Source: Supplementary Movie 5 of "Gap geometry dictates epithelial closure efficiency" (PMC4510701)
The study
The authors grow sheets of MDCK (dog kidney epithelial) cells around PDMS stencils, lift the stencils off to leave undamaged gaps of chosen shapes, and film how the sheet moves into the gap. They ask how cell crawling and contraction of an actomyosin cable at the edge contribute where the edge is curved differently. Tissue protruding into the gap is called positive curvature; the opposite is called negative.

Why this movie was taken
To measure the traction forces cells exert on the substrate while a gap closes. The cells express GFP-actin and sit on flexible PDMS micropillars whose tops carry Cy3-fibronectin; pillar deflection gives the force. No drug treatment is mentioned. Left: merge of GFP-actin (green) and Cy3-fibronectin pillar tops (red). Middle: pillar tops alone (grey). Right: force vectors showing direction and magnitude; in the matching figure, dark blue means above 15 nN. One image every 5 min, 14 frames. No clock or scale bar is visible.

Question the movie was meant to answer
How are traction forces distributed and oriented around the gap, and do they change with edge shape and over time?

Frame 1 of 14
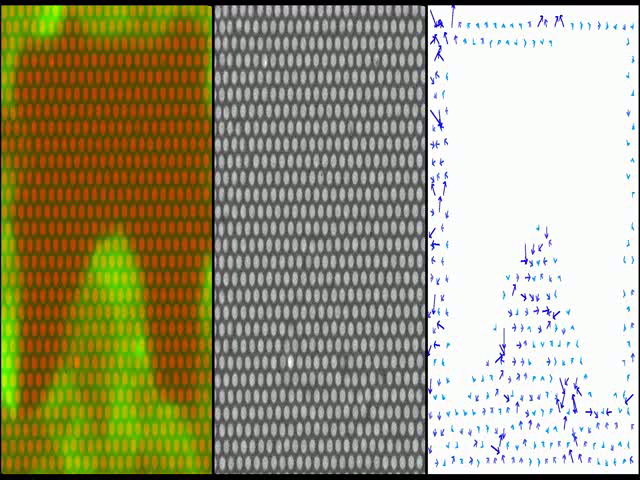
The MDCK sheet borders an undamaged, fibronectin-coated gap, and a tongue of epithelium juts into it, giving a positively curved tip and, where the tongue's flanks meet the side tissue, two negatively curved recesses. Two actin machines could move this edge. In lamellipodia, actin polymerisation pushes the membrane forward while integrins grip fibronectin and actomyosin pulls the substrate backward, into the tissue. A multicellular actomyosin cable, linked from cell to cell through adherens junctions, instead shortens along the edge; in other epithelia it advances concave margins like a purse string and, where anchored to the substrate, can pull it toward the gap. Pillar deflection reports these pulls, so its direction can help separate crawling from cable tension.

At this starting point the gap is wide open and its pillars carry no plotted forces. The cells at the tongue's tip already pull several pillars back toward its base, as crawling cells would. One cluster on the upper margin also pulls away from the gap, whereas forces along one side margin are strong but mixed in direction, and those on the opposite side are weak. Deeper in the tongue, vectors vary, probably reflecting tension between neighbouring cells. The staggered pillar spacing suggests the picture is squeezed about twofold across the tongue, so the tip is blunter and sideways pulls are stronger than drawn. No distinct GFP-actin cable is resolved, so cable assembly cannot yet be judged.

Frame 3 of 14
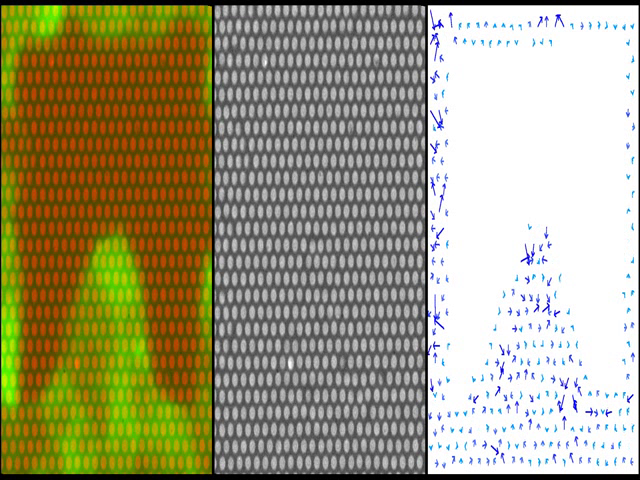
The epithelium keeps its grip over these 10 minutes with little net closure, so force is being built and redistributed faster than the edge advances. The tongue's tip cells barely move forward yet still pull several pillars back toward the tongue's base. This persistence supports crawling-type traction: integrins probably hold fibronectin while actomyosin pulls rearward, and this need not produce immediate advance because neighbours behind the tip resist being stretched.

Along one flank, a strong rearward pull has shrunk, probably because cells there released or rebuilt adhesions. Near the foot of the other flank, strong opposing pulls persist, consistent with neighbouring cells tugging against each other. The recess beside the flank that lost its strong pull may have begun to fill, by no more than about one pillar row, whereas its counterpart hardly changes. GFP-actin still resolves no continuous cable, so that slight advance cannot yet be assigned to purse-string contraction or crawling.

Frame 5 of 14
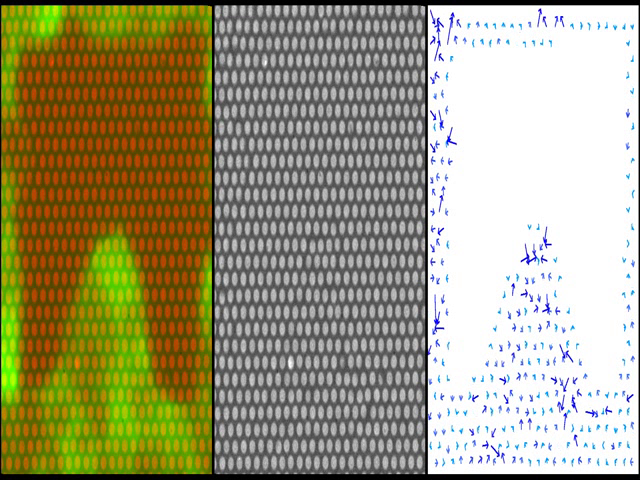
The sheet is now gaining ground mainly in one concave recess, between the tongue and the side margin with the strong forces. There the epithelium covers more than half of another pillar row, while the tip stays nearly stationary and the opposite recess changes little. This strengthens the earlier hint of filling. The recess pillars are deflected barely more than empty pillars in the open gap, too little for their directions to be trusted, so this advance does not need large local traction. Cable tension shared between cells could lift a concave edge while loading few pillars, but low-force crawling fits as well, and GFP-actin still resolves no cable.

The tip cells, by contrast, keep pulling toward the tongue's base, more strongly on one side, without gaining ground, so traction size does not predict edge speed here. The strong pulls on the flank beside the filling recess have faded, and a new oblique pull appears on the other flank, probably as adhesions or contractility are remodelled. The bright cell bordering the filling recess also draws its lower end slightly along the side margin.

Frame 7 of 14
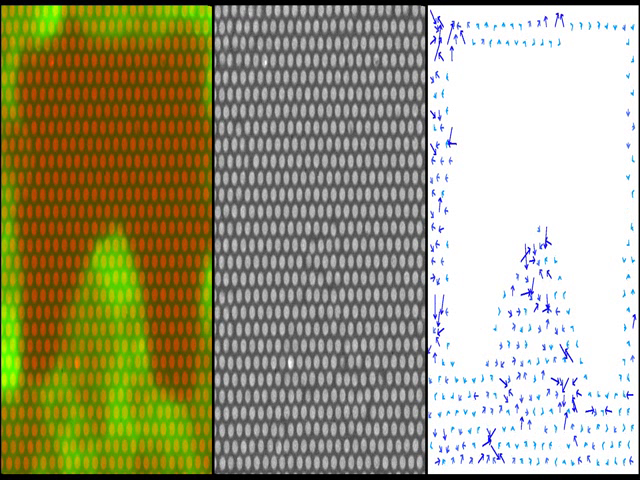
The epithelium keeps closing the same concave recess, slightly more slowly, while the tip's thin front broadens and gains at most a quarter of a pillar row. Tissue spans the foot of that recess as a continuous strip, yet its pillars stay almost as undeflected as empty ones. That supports advance under low local traction, though shared edge tension and weak crawling remain indistinguishable without a resolved cable. The opposite recess creeps by only about a fifth of a row, so concavity alone does not set the pace.

In the tongue, strong rearward traction now reaches deeper, with a pull toward the base a few pillar rows behind the tip, suggesting that follower cells also grip and contract. The bright side-margin cell continues to draw up its lower end, while pillars near its upper end are pulled along the margin toward its middle and one near its lower part is pulled the opposite way. Pulls from both ends are expected if the cell is shortening, although tension along the edge could contribute. In the upper corner beside that margin, cells newly load several pillars and pull them away from the gap, so a concave edge can also bear crawling-like forces.

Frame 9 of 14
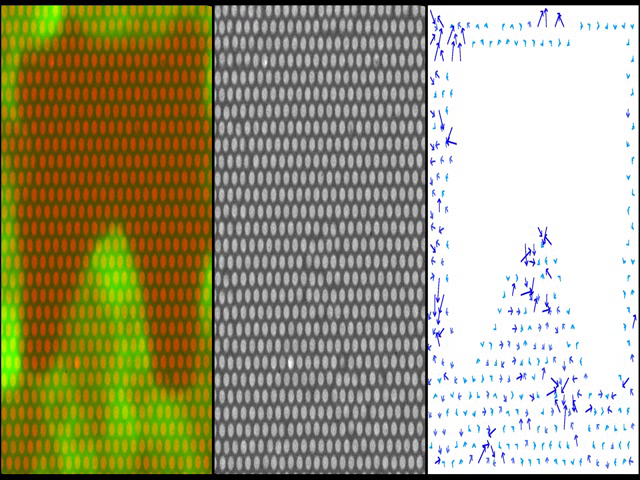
The epithelium is now filling both concave recesses while its convex tip stays put. Cells in the earlier-filling recess have moved up by less than half a pillar row, and the adjoining flank of the tongue has spread slightly into the gap. The opposite recess, which had only been creeping, gains about half a row in its corner, so concavity increasingly looks favourable. Forces on the filling flank's foot stay small, but an oblique pull appears in the opposite corner, directed into the tissue and toward the tongue. It could combine rearward crawling traction with tension along the edge.

The strongest new force lies on the side margin, beside the upper end of the bright cell. A pillar there is pulled along the margin toward that cell about four times harder than 10 minutes ago, just as the cell's shortening slows; probably its contraction meets more resistance and turns into tension. At one foot of the tongue, another pillar is drawn more firmly sideways across the tissue, so tension is concentrating there too.

At the tip, the pulls tilt inward instead of pointing straight back, while the oblique pull on the later-filling recess's flank collapses. Adhesions are probably turning over. Upper-corner cells pull their new pillars harder without clear advance, so strong crawling-like traction still need not mean movement. GFP-actin resolves no cable.

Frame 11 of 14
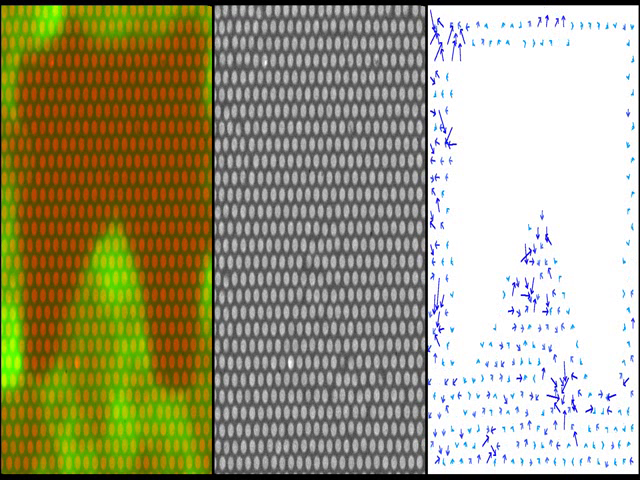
The tongue's convex tip has begun to creep forward, and its cells are gripping fresh substrate as they go. A narrow finger of GFP-actin reaches nearly one row farther while the body behind it gains about a fifth of a row. The leading cells load that next pillar, undeflected five minutes earlier, and pull it straight back toward the tongue's base. The inward-tilted pulls just behind realign the same way. Traction opposite to travel on newly reached fibronectin fits crawling led by a thin protrusion.

The earlier-filling recess stalls, its edge even sagging slightly, while the later one advances at most slightly. Just behind that later edge, cells pull a pillar more strongly sideways toward the tongue. This could reflect tension along the margin, but the pull also points toward the flank's foot, where strong forces now converge from several sides. Cells there probably form a local contractile focus, so a purse-string cable, still unresolved by GFP-actin, is not required.

On the side margin, the pull toward the bright cell grows further and is now the strongest in the field, although the cell has almost stopped shortening. Tissue at a fairly straight edge can therefore load the substrate more than the convex tip does.

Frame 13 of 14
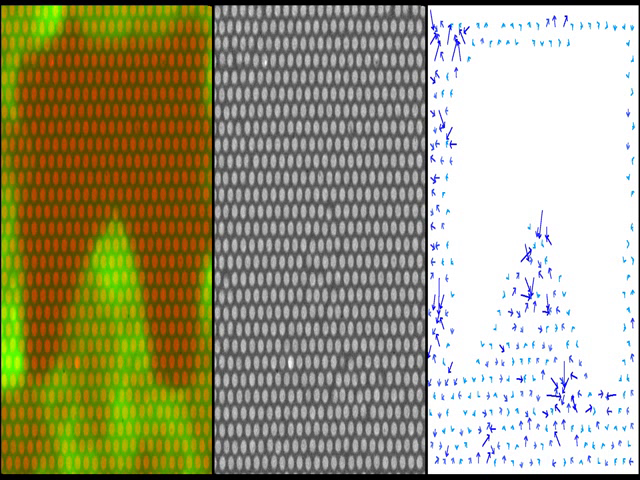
The tip cells now put a growing share of their traction on the front pillar, while the body of the tip follows the finger by less than half a pillar row. The rearward pull on that pillar, small when they first engaged it, triples in 10 minutes until it is among the strongest in the tongue, whereas some pulls just behind weaken. This supports the crawling interpretation: new integrin adhesions probably mature under actomyosin tension as older ones release. A few rows farther back, pulls toward the base hold steady, so follower cells also bear load.

In the upper corner, where cells have long pulled away from the gap, the sheet now loads one further pillar and pulls it back into the tissue. A concave edge can therefore advance with crawling-like traction too.

The later-filling recess barely moves, and the earlier one has lost a little of its gain. The oblique pull in the later-filling corner fades, so it was probably transient, while the contractile focus at the flank's foot strengthens and the side margin keeps the largest pull of all. GFP-actin still resolves no cable, leaving any purse-string contribution untested.

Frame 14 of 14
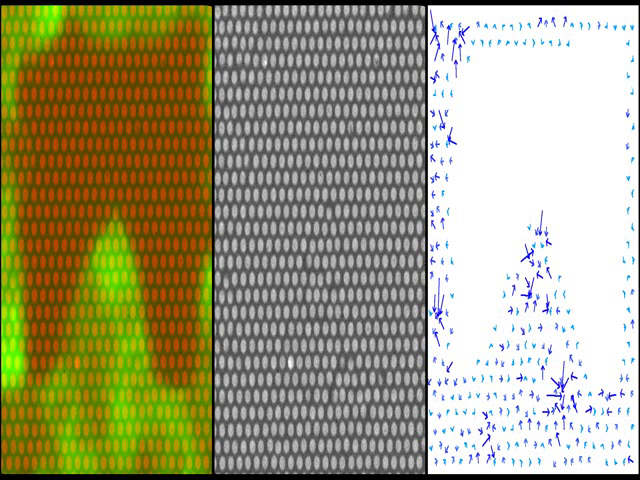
The epithelium barely advances in this last 5-minute step, but its cells keep the substrate under tension. The tip cells still pull their front pillar strongly toward the tongue's base, though slightly less than before, so that grip now looks like a sustained adhesion rather than a brief contact. In the upper corner, cells pull a recently reached pillar about twice as hard, back into the tissue. This repeats the tip's sequence of engaging first and loading later, probably as new integrin adhesions strengthen under actomyosin tension. The contractile focus at the flank's foot and the strong pull on the side margin persist, while smaller forces fluctuate.

After 65 minutes most of the gap is still open. The convex tip combines strong rearward traction with slow crawling, whereas the earlier-filling recess gained the most ground with little measurable traction and then stalled. That contrast suggests that edge shape affects how cells advance, but the upper corner shows that concave edges can crawl too, and the hardest pull lies on a nearly straight margin. With no resolved cable, purse-string contraction remains an inference.

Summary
MDCK cells close an undamaged gap by gripping fibronectin through integrins and pulling with actomyosin, while cell junctions share tension across the sheet. Crawling cells extend actin-driven lamellipodia and pull the substrate rearward; a junction-linked actomyosin cable could also draw a concave edge forward. From 0 to 45 min, the tongue's convex tip pulled mostly toward its base but gained only about a third of a pillar row. Meanwhile, one concave recess gained about two rows, mostly by 30 min, with pillars barely deflected, then stalled from 40 min and sagged slightly. The opposite recess crept, then gained about half a row in its corner between 30 and 40 min, and about one row in all. At 50 min, the tip sent out a narrow finger and engaged a pillar farther out; by 60 min it pulled that pillar three times harder, and the body of the tip had gained about one row by the end. A side-margin pillar beside a shortening bright cell became the most strongly pulled in the field after 30 min. Upper-corner cells pulled strongly away from the gap and loaded a further pillar by 60–65 min. Most of the gap stayed open. GFP-actin resolved no cable here, so crawling is supported, but purse-string contraction remains inferred.

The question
Partly. Traction is patchy: strong at the convex tip, one side margin, the upper corner and one flank's foot, but weak along the opposite margin. At the pillars nearest the edge, the average pull points into the tissue at the tip, flanks, weak side margin, later-filling recess and upper corner, and is close to zero along most of the upper margin and the strong side margin, whose large forces lie deeper and run mainly along the edge. Tip forces point mostly toward the tongue's base, with an inward tilt at frame 9. The earlier-filling recess hardly exceeds the scatter of empty pillars, whereas concave upper-corner cells pull strongly into the tissue (frames 7–14). Forces therefore vary with location and change within minutes, but curvature sign alone does not predict them. Sustained gap-directed pulling is essentially absent at the edge; one pillar deeper in the strong side margin shows it, but neighbours pull the other way. Other work finds crawling favoured at convex edges and purse-string movement at concave ones [PMC12527913], and a companion GFP-actin film of a similarly shaped gap shows a bright continuous cable along margins, flanks and recesses. Its absence here is therefore probably a limit of resolution. This movie covers one gap and only early closure, and the picture appears squeezed about twofold across the tongue, which shortens sideways forces.

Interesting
First, forces converge near one flank's foot, increasingly from frame 7 to 14, including one of the field's strongest sideways pulls. Cells there may form a contractile focus that anchors the tongue. The convergence is clear; its role is a guess. Image myosin and junctions with the forces, then locally inhibit Rho kinase and watch the tip.

Second, tip cells engage a new pillar weakly at frame 11 and pull it three times harder by frame 13, with a similar sequence in the upper corner. Adhesions may strengthen under tension over 5–15 minutes. I am moderately confident, given few pillars. Image paxillin or vinculin faster, with and without blebbistatin.

Third, one side margin pulls about twice as hard as its similarly straight opposite. Its bright cell shortens by nearly a fifth, mostly in the first 35 min; traction beside its upper end then rises as shortening stops. Contraction may turn from shortening into tension once the cell meets resistance. Timing is clear, but which cell pulls is not, and cropping hides the tissue behind. Compare many gaps with mosaic labelling and wider fields.

